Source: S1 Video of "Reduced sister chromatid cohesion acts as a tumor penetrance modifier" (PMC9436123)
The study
The authors ask whether having only one working copy of esco2, a gene needed to establish cohesion between sister chromatids, affects chromosome segregation and tumour formation. They work with zebrafish, mice and human tumour data. In living zebrafish embryos they film single cells dividing, and compare esco2 heterozygotes with wild-type siblings.

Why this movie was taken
It is from the wild-type (esco2+/+) side of that comparison. The embryo, about 24 hours post-fertilization, was anaesthetised, embedded in agarose and filmed in the tail. It had been injected with mRNA at the one-cell stage: H2A.F/Z-EGFP labels DNA/chromatin green, and CaaX-mCherry labels cell membranes red. Confocal, 60x objective; z-stacks through about 40 µm were taken every 2 min for 2 h, made into 3D projections, and cropped to an individual division. Single panel; no clock or scale bar is visible in the frames supplied. The playback file repeats frames (about 26 distinct images).

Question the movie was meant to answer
How do the chromosomes of a cell in a wild-type embryo behave through mitosis, how long does it take, and are there any errors?

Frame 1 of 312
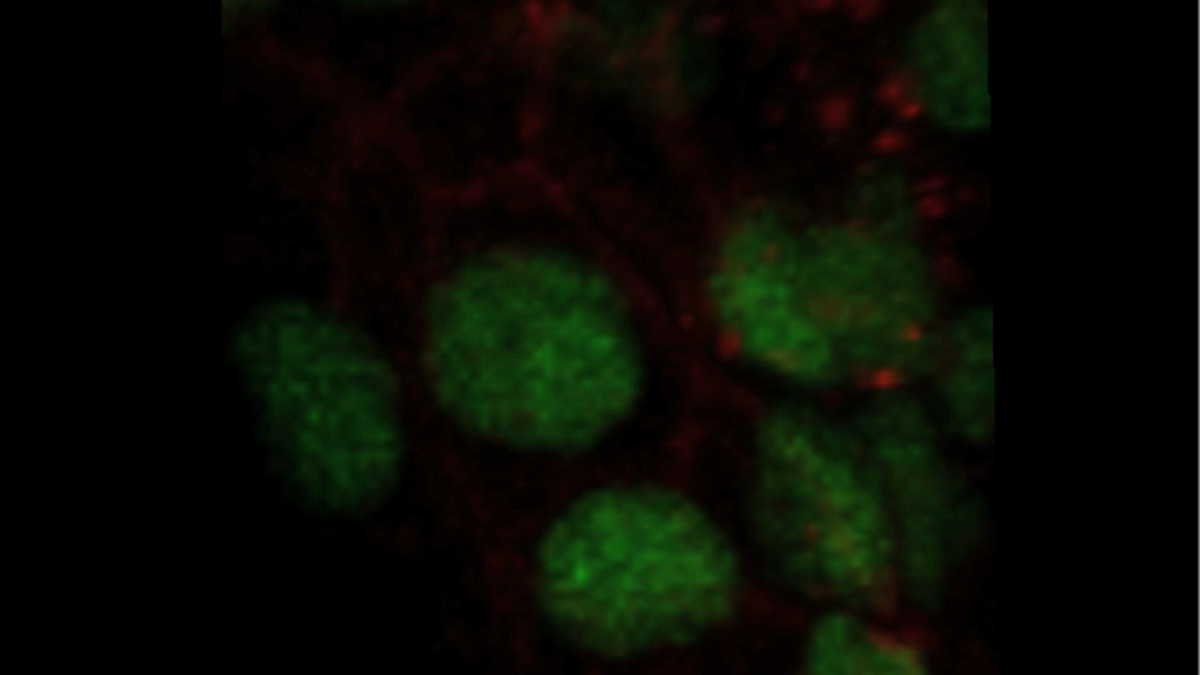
These are cells in the tail of a one-day-old zebrafish embryo, a growing tissue in which many cells still divide. H2A.F/Z-EGFP is built into nucleosomes and so reports how chromatin is packed, while CaaX-mCherry outlines the plasma membranes. Before a cell divides, it copies its DNA in S phase, and Esco2 acetylates the cohesin subunit Smc3 so that cohesin rings hold sister chromatids together. That cohesion lets sister kinetochores pull against each other on the spindle until every pair is attached to opposite poles; separase then cuts the remaining cohesin and the sisters part. Weak cohesion would be expected to show as misaligned or lagging chromosomes, or a delayed anaphase. With two working esco2 copies, this embryo sets the normal standard for timing and accuracy.

At this point no cell is visibly in mitosis. Every nucleus keeps a smooth, closed outline filled with finely mottled chromatin, so the DNA is decondensed and the nuclear envelopes are probably intact. The two rounded nuclei nearest the centre are larger than some neighbours or more brightly labelled, which could fit replicated DNA in G2, but reporter dose and depth also affect this. Membrane label is faint, with bright puncta that are probably endocytic vesicles.

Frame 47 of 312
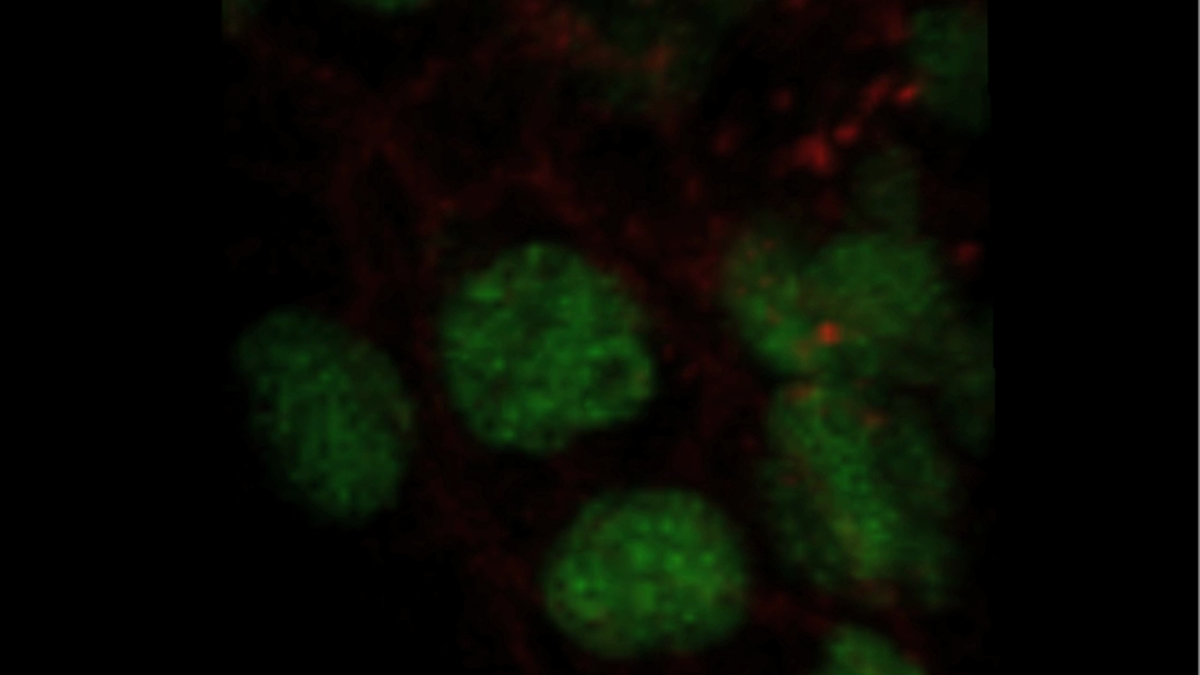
The larger central cell appears to be entering prophase. Over roughly 6 to 8 minutes its H2A.F/Z-EGFP signal has changed from a fine, even mottle into coarser strands separated by dark gaps, and the nuclear outline has become lobed, while nuclear size and overall brightness have hardly changed. The oval neighbour beside it stays finely mottled, which argues against a general change in focus or brightness. Cdk1–cyclin B activity and condensin II probably drive this compaction, folding replicated chromatin into separate chromosomes inside a still-closed nucleus. In other vertebrate cells, much of the arm cohesin is released at this stage, while Smc3 acetylation by Esco2 and its paralogue Esco1 helps the remainder persist.

The round chromatin-free pocket near one edge could be a nucleolus or a nuclear-envelope fold, perhaps indented by centrosomal microtubules; neither is labelled. The round nucleus below keeps its smooth outline and the same granularity it had at the start, so it shows no sign of entering mitosis. No spindle alignment is visible yet.

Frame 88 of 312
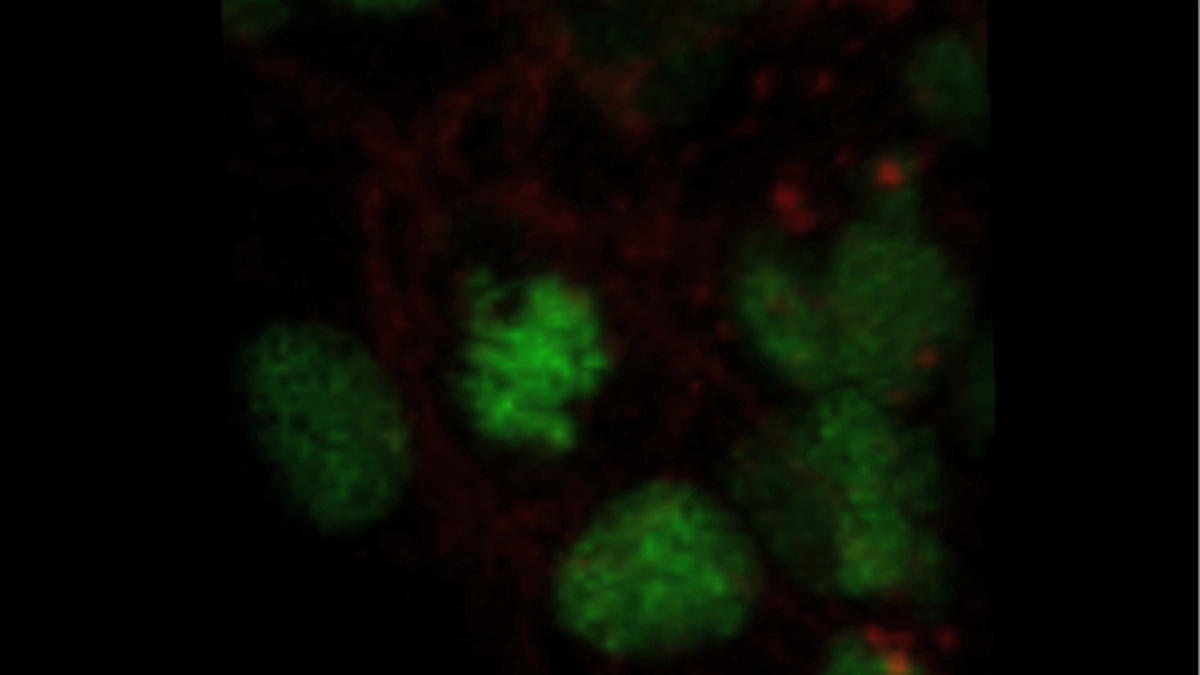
The central cell has gone from prophase into prometaphase, and its nuclear envelope has probably broken down. Within about 2 minutes of the last note its chromatin lost the closed outline and drew into a smaller, brighter mass; over the next 4 minutes chromosome arms projected from a ragged edge, then pulled in to a narrower cluster covering about two-thirds of the former nuclear area. The brighter H2A.F/Z-EGFP fits the same histones packed into less volume, since the oval neighbour did not brighten. Once the envelope opens, spindle microtubules can reach the kinetochores, and dynein and kinesin motors with growing microtubule ends probably drive this gathering.

Arms still stick out around a chromatin-free gap at one side, so there is no clear metaphase plate. At this stage that is ordinary congression, not an error. Unattached kinetochores would keep the spindle checkpoint on, protecting the remaining cohesin from separase.

The round nucleus below keeps its smooth, mottled form, so it remains in interphase.

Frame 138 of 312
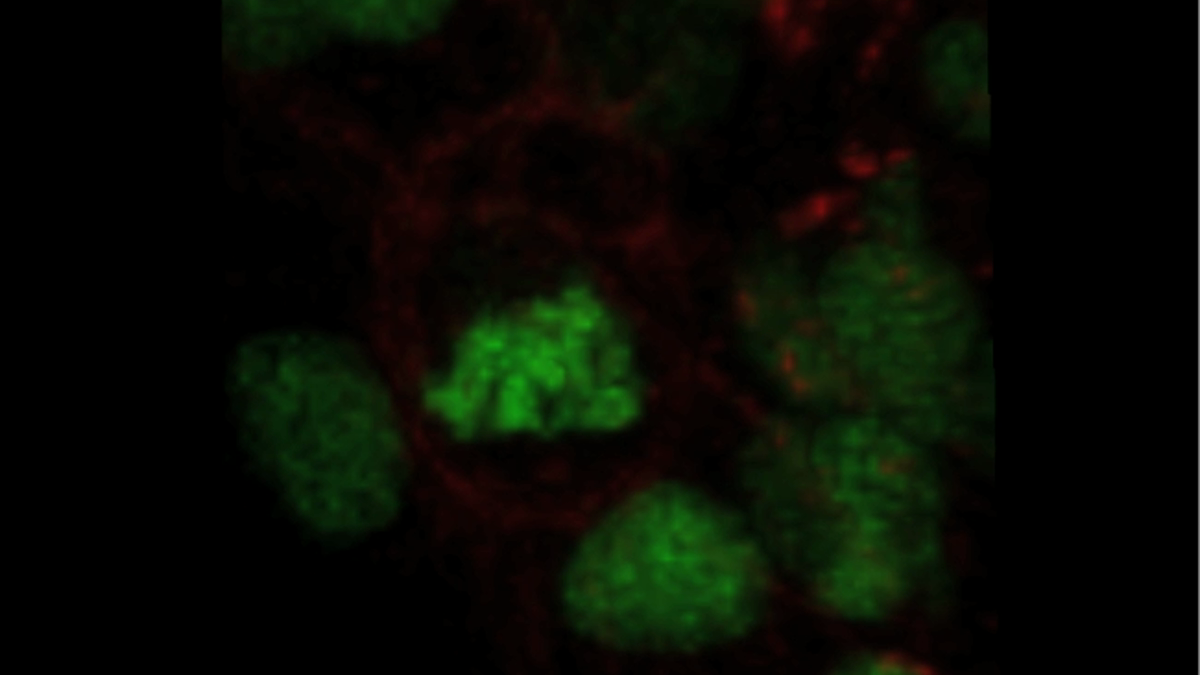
The central cell is still congressing its chromosomes, about 12 to 14 minutes after its nuclear envelope probably opened. Over the last 8 minutes or so the chromosomes spread into a rounded, rosette-like array, the gap at its edge closed, and they then settled into a dome with one nearly straight face that persists in the last two time points. Kinetochore capture and chromokinesin pushing on the arms probably drive this. The changing outline could also be a forming plate that turns with its spindle, because the projection flattens a tilted plate into a broad mass.

Stubby arms still project from the domed side, so alignment looks incomplete or is seen obliquely. All the chromatin stays in one mass, with no separated sisters or stray chromosome, which fits cohesion holding and the checkpoint still delaying anaphase.

CaaX-mCherry now outlines a rounder cell with clear cytoplasm around the chromosomes, consistent with mitotic rounding by cortical actomyosin and osmotic pressure. The neighbouring nuclei remain in interphase.

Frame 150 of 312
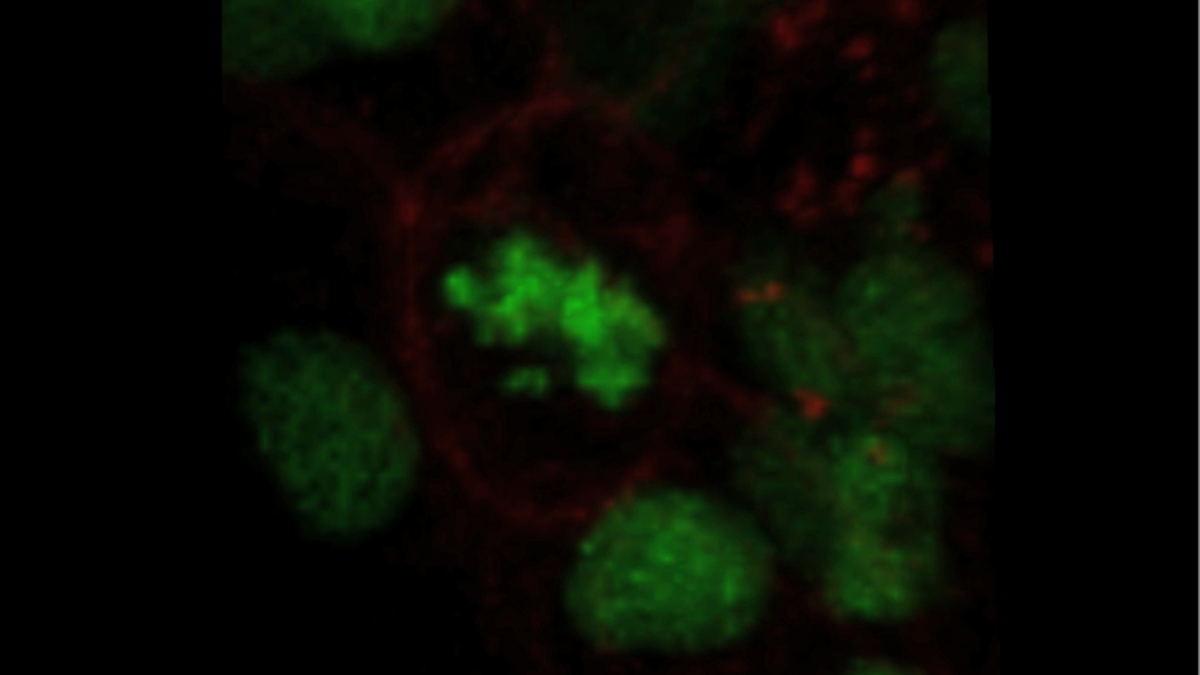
The central cell is drawing most of its chromosomes into a narrower band, probably an early metaphase plate turning toward edge-on view, and is bringing them to its middle. In about 2 minutes the broad dome, which lay toward the end nearest the round nucleus, has become a ragged, bent bar lying obliquely across the rounded cell, its centre shifted by about a quarter of the bar's length. Microtubule forces that balance the two half-spindles and astral pulling at the cortex could centre the array, though neither is labelled.

One small piece of chromatin now sits apart from the bar, where the dome's base had been, as if left behind. It carries roughly 2 to 3% of the H2A.F/Z-EGFP signal in the array; zebrafish cells enter mitosis with 50 replicated chromosomes, so it is most likely one or two not yet congressed: attached to one pole only, awaiting capture by the other or transport along spindle fibres by CENP-E. A projecting arm is less likely, because the signal between piece and bar falls almost to background. Early loss of cohesion could scatter chromatids too, but one piece in a wild-type cell is weak evidence for that.

The main mass has not split in two, so anaphase has not visibly begun. An unattached kinetochore on the outlying piece would keep the checkpoint on; whether it rejoins will show if this is an error.

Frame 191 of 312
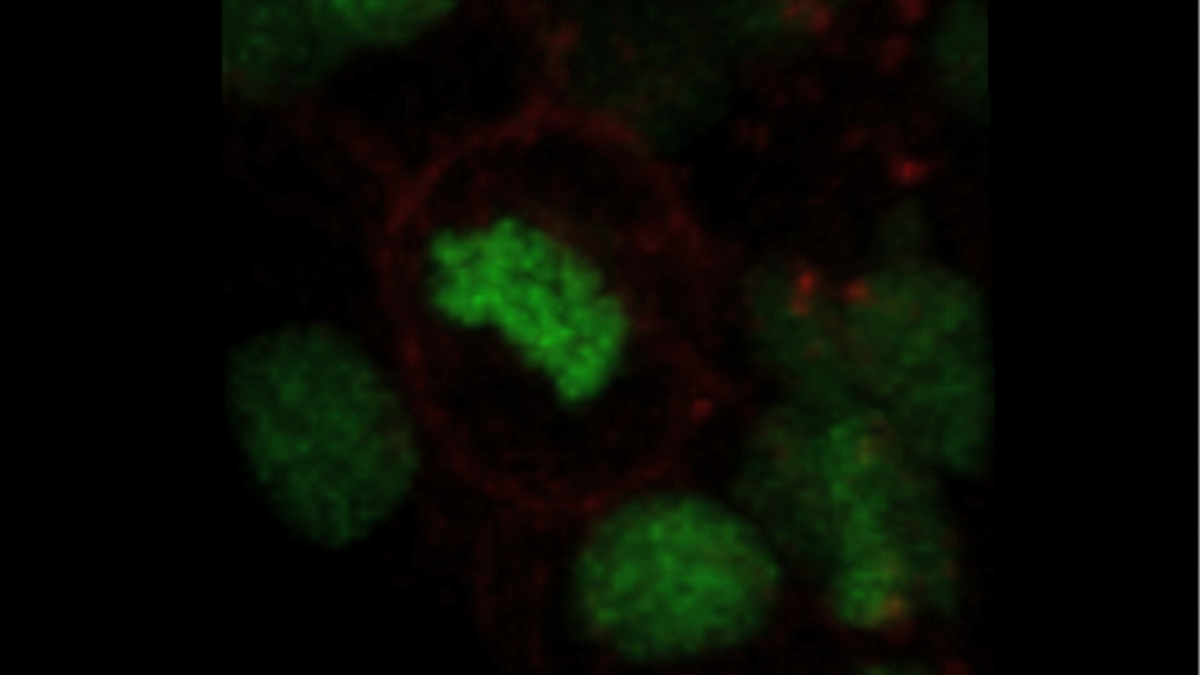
The central cell has brought its chromosomes together into a metaphase plate and is probably holding them there, roughly 20 to 22 minutes after its nuclear envelope opened. The outlying piece of chromatin is gone at the next distinct time point, and the array has become a compact oblique bar. That supports a late-congressing chromosome and gives no sign of a lasting error, although a rotating plate could also have hidden or merged it.

Over the next few minutes the bar narrows and kinks, then broadens into a curved, mottled band. Because this is a projection, the swing from narrow to broad probably reflects the plate rocking with its spindle as astral microtubules pull on the cortex. The last broadening could also be sisters just starting to part, but no gap divides the band.

A single mass fits cohesin still resisting spindle tension. The checkpoint may be finishing its last attachments before APC/C releases separase. Neighbouring nuclei remain in interphase.

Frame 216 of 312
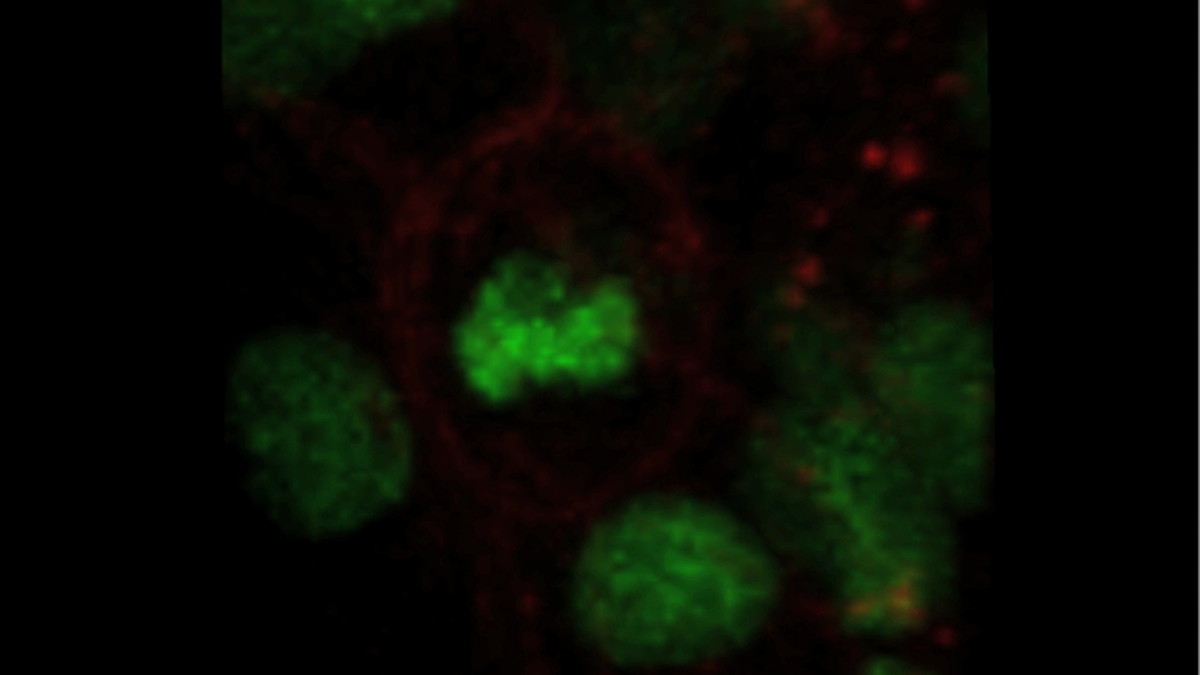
The central cell is still in metaphase or finishing congression, about 24 to 26 minutes after its envelope probably opened, and is turning its chromosome array rather than dividing it. Over roughly 4 minutes the oblique band widens at one end, then becomes a shorter, brighter, notched mass whose long axis has swung by about 45 to 50 degrees in projection, nearly all of it in the last 2 minutes. The array stays within the central part of the cell throughout. Dynein at the cortex, pulling on astral microtubules, could rotate the spindle this way. The notch and dimmer lobe may be the far side of a tilted, ring-like plate, or a few chromosomes still off the plate; the projection cannot separate these.

The earlier broadening was probably not sisters parting, because anaphase would normally have produced two masses by now. One connected mass in a still-round, unfurrowed cell fits cohesin remaining uncut. No stray chromosome has reappeared, so the late piece looks incorporated. The wait is long: in an earlier study of wild-type zebrafish embryos at this age, whole divisions from envelope breakdown to re-formation averaged 21 minutes (PMC4527282). Late attachments, normal variation or stress from imaging could each slow this cell; the delay alone is not evidence of an error.

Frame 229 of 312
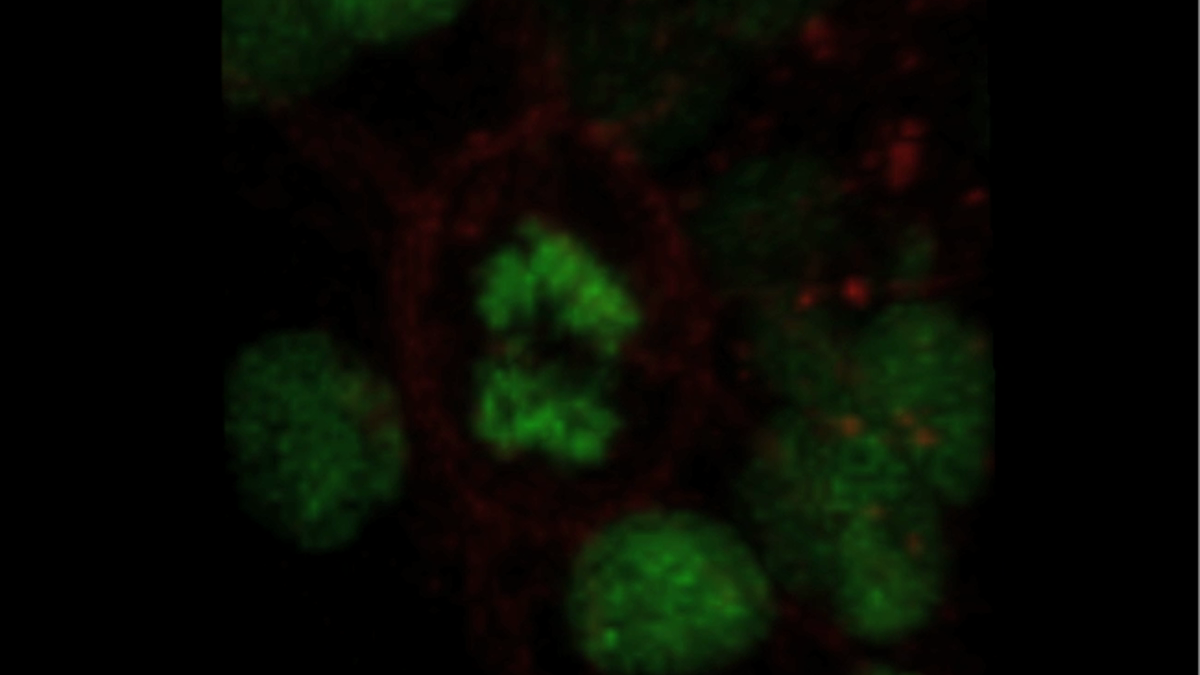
The central cell has entered anaphase: within about 2 minutes its single chromosome mass has become two, some 26 to 28 minutes after its envelope probably opened. APC/C has probably triggered destruction of securin and cyclin B, freeing separase to cut the remaining cohesin. Such an abrupt split suggests that cohesion held until most sisters could part together. Each set is dimmer than the plate, as expected when the labelled chromatin is shared between two.

The sets part roughly at right angles to the last plate's straight face, so the notched mass was more likely a tilted plate than incomplete congression. The set farther from the round neighbour arches, its ends pointing back into the gap, probably because kinetochores lead and arms trail as their microtubules shorten and the spindle lengthens.

Dim chromatin still spans the gap toward its flanks, most continuously on the side nearer the oval neighbour, at about a third of the sets' brightness. Long arms not yet pulled clear would look like this so soon after separation; a thin bridge or a lagging chromosome cannot be ruled out until the sets move farther apart. The membrane shows no clear furrow, so cytokinesis has not visibly begun.

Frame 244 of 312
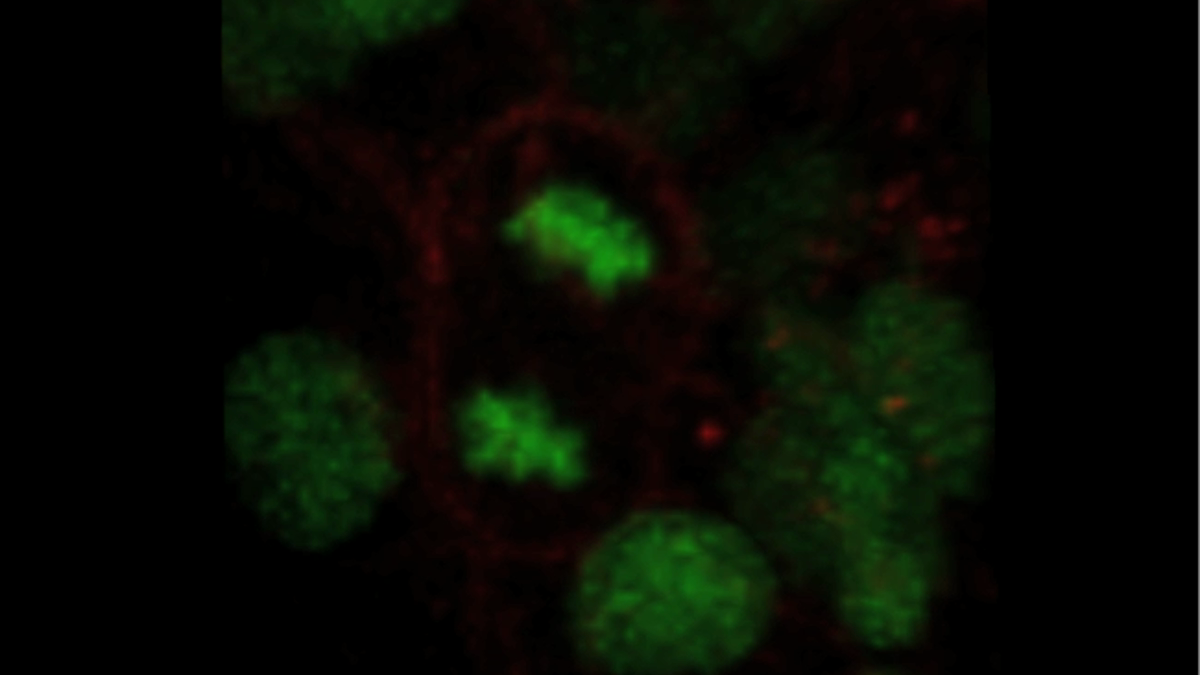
The central cell has reached late anaphase. In about 2 minutes its two chromosome sets have moved outward, widening the distance between their centres by about 70%; relative to the neighbouring tissue, the set farther from the round nucleus has travelled more than the nearer one. Shortening kinetochore microtubules (anaphase A) and an elongating spindle (anaphase B) probably both contribute, but without labelled poles their shares cannot be separated.

Each set has packed into a shorter, brighter bar, with the arch gone from the farther set. Trailing arms have probably been drawn in, and in other animal cells condensin and Aurora B promote such compaction, which helps keep arms clear of the cleavage plane and gather them into one nucleus. The two bars stay roughly parallel and differ in projected area by less than a fifth.

The dim chromatin that spanned the gap has gone, the space between the sets being down at background, so it was probably trailing arms rather than a lasting bridge. This supports clean sister separation, although a dim fragment could escape detection. CaaX-mCherry appears to bend inward on one flank, possibly the start of RhoA-driven furrowing, but the opposite flank remains straight.

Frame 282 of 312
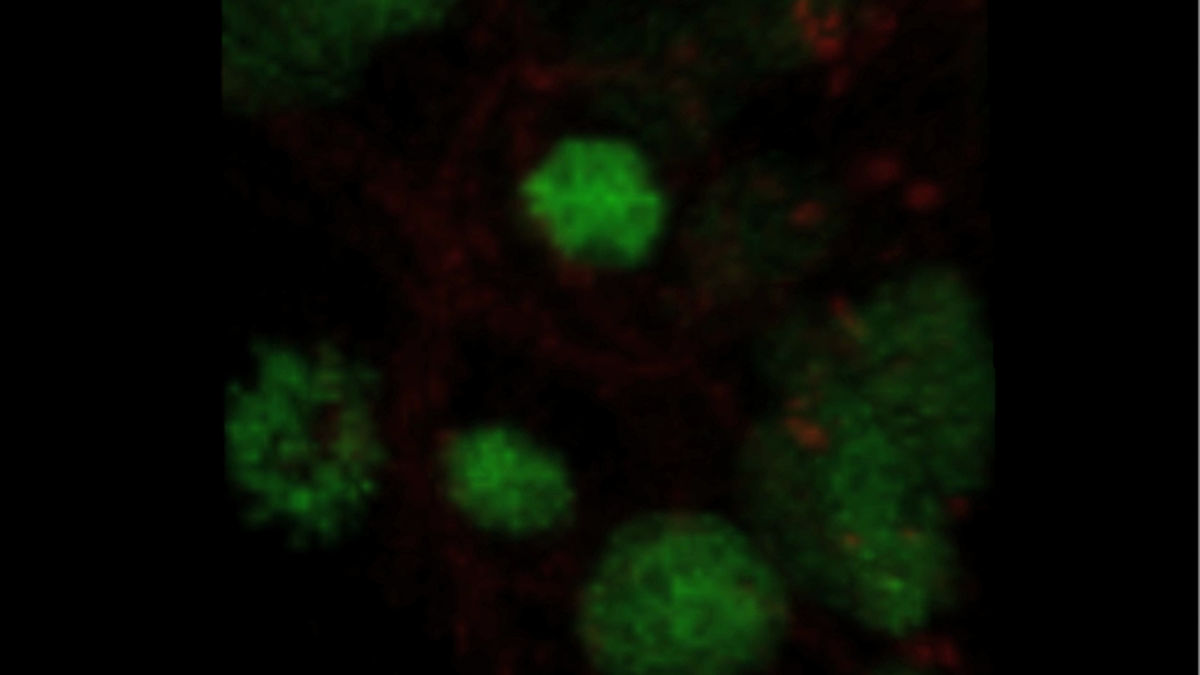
The central cell has passed through telophase and is dividing into two daughters, about 34 to 36 minutes after its envelope probably opened. Within the first 2 minutes CaaX-mCherry indents both flanks and draws between the chromosome sets, confirming the suspected furrow; RhoA-driven actomyosin probably tightens this ring. Membrane still lies between the daughters 4 minutes later, though these images cannot show whether abscission is complete.

Each chromosome bar then rounds into a compact mass, as expected when Cdk1 substrates are dephosphorylated and envelopes re-form around the chromatin. The farther daughter's chromatin looks larger and brighter, but tilt and depth could cause this, so it is not evidence of unequal segregation. No bridge, lagging chromosome or micronucleus is visible.

The oval neighbour has meanwhile probably entered prophase: its fine mottle has broken into coarse strands with dark gaps and a ragged edge over about 4 minutes, repeating the central cell's earlier change. The round nucleus below stays in interphase.

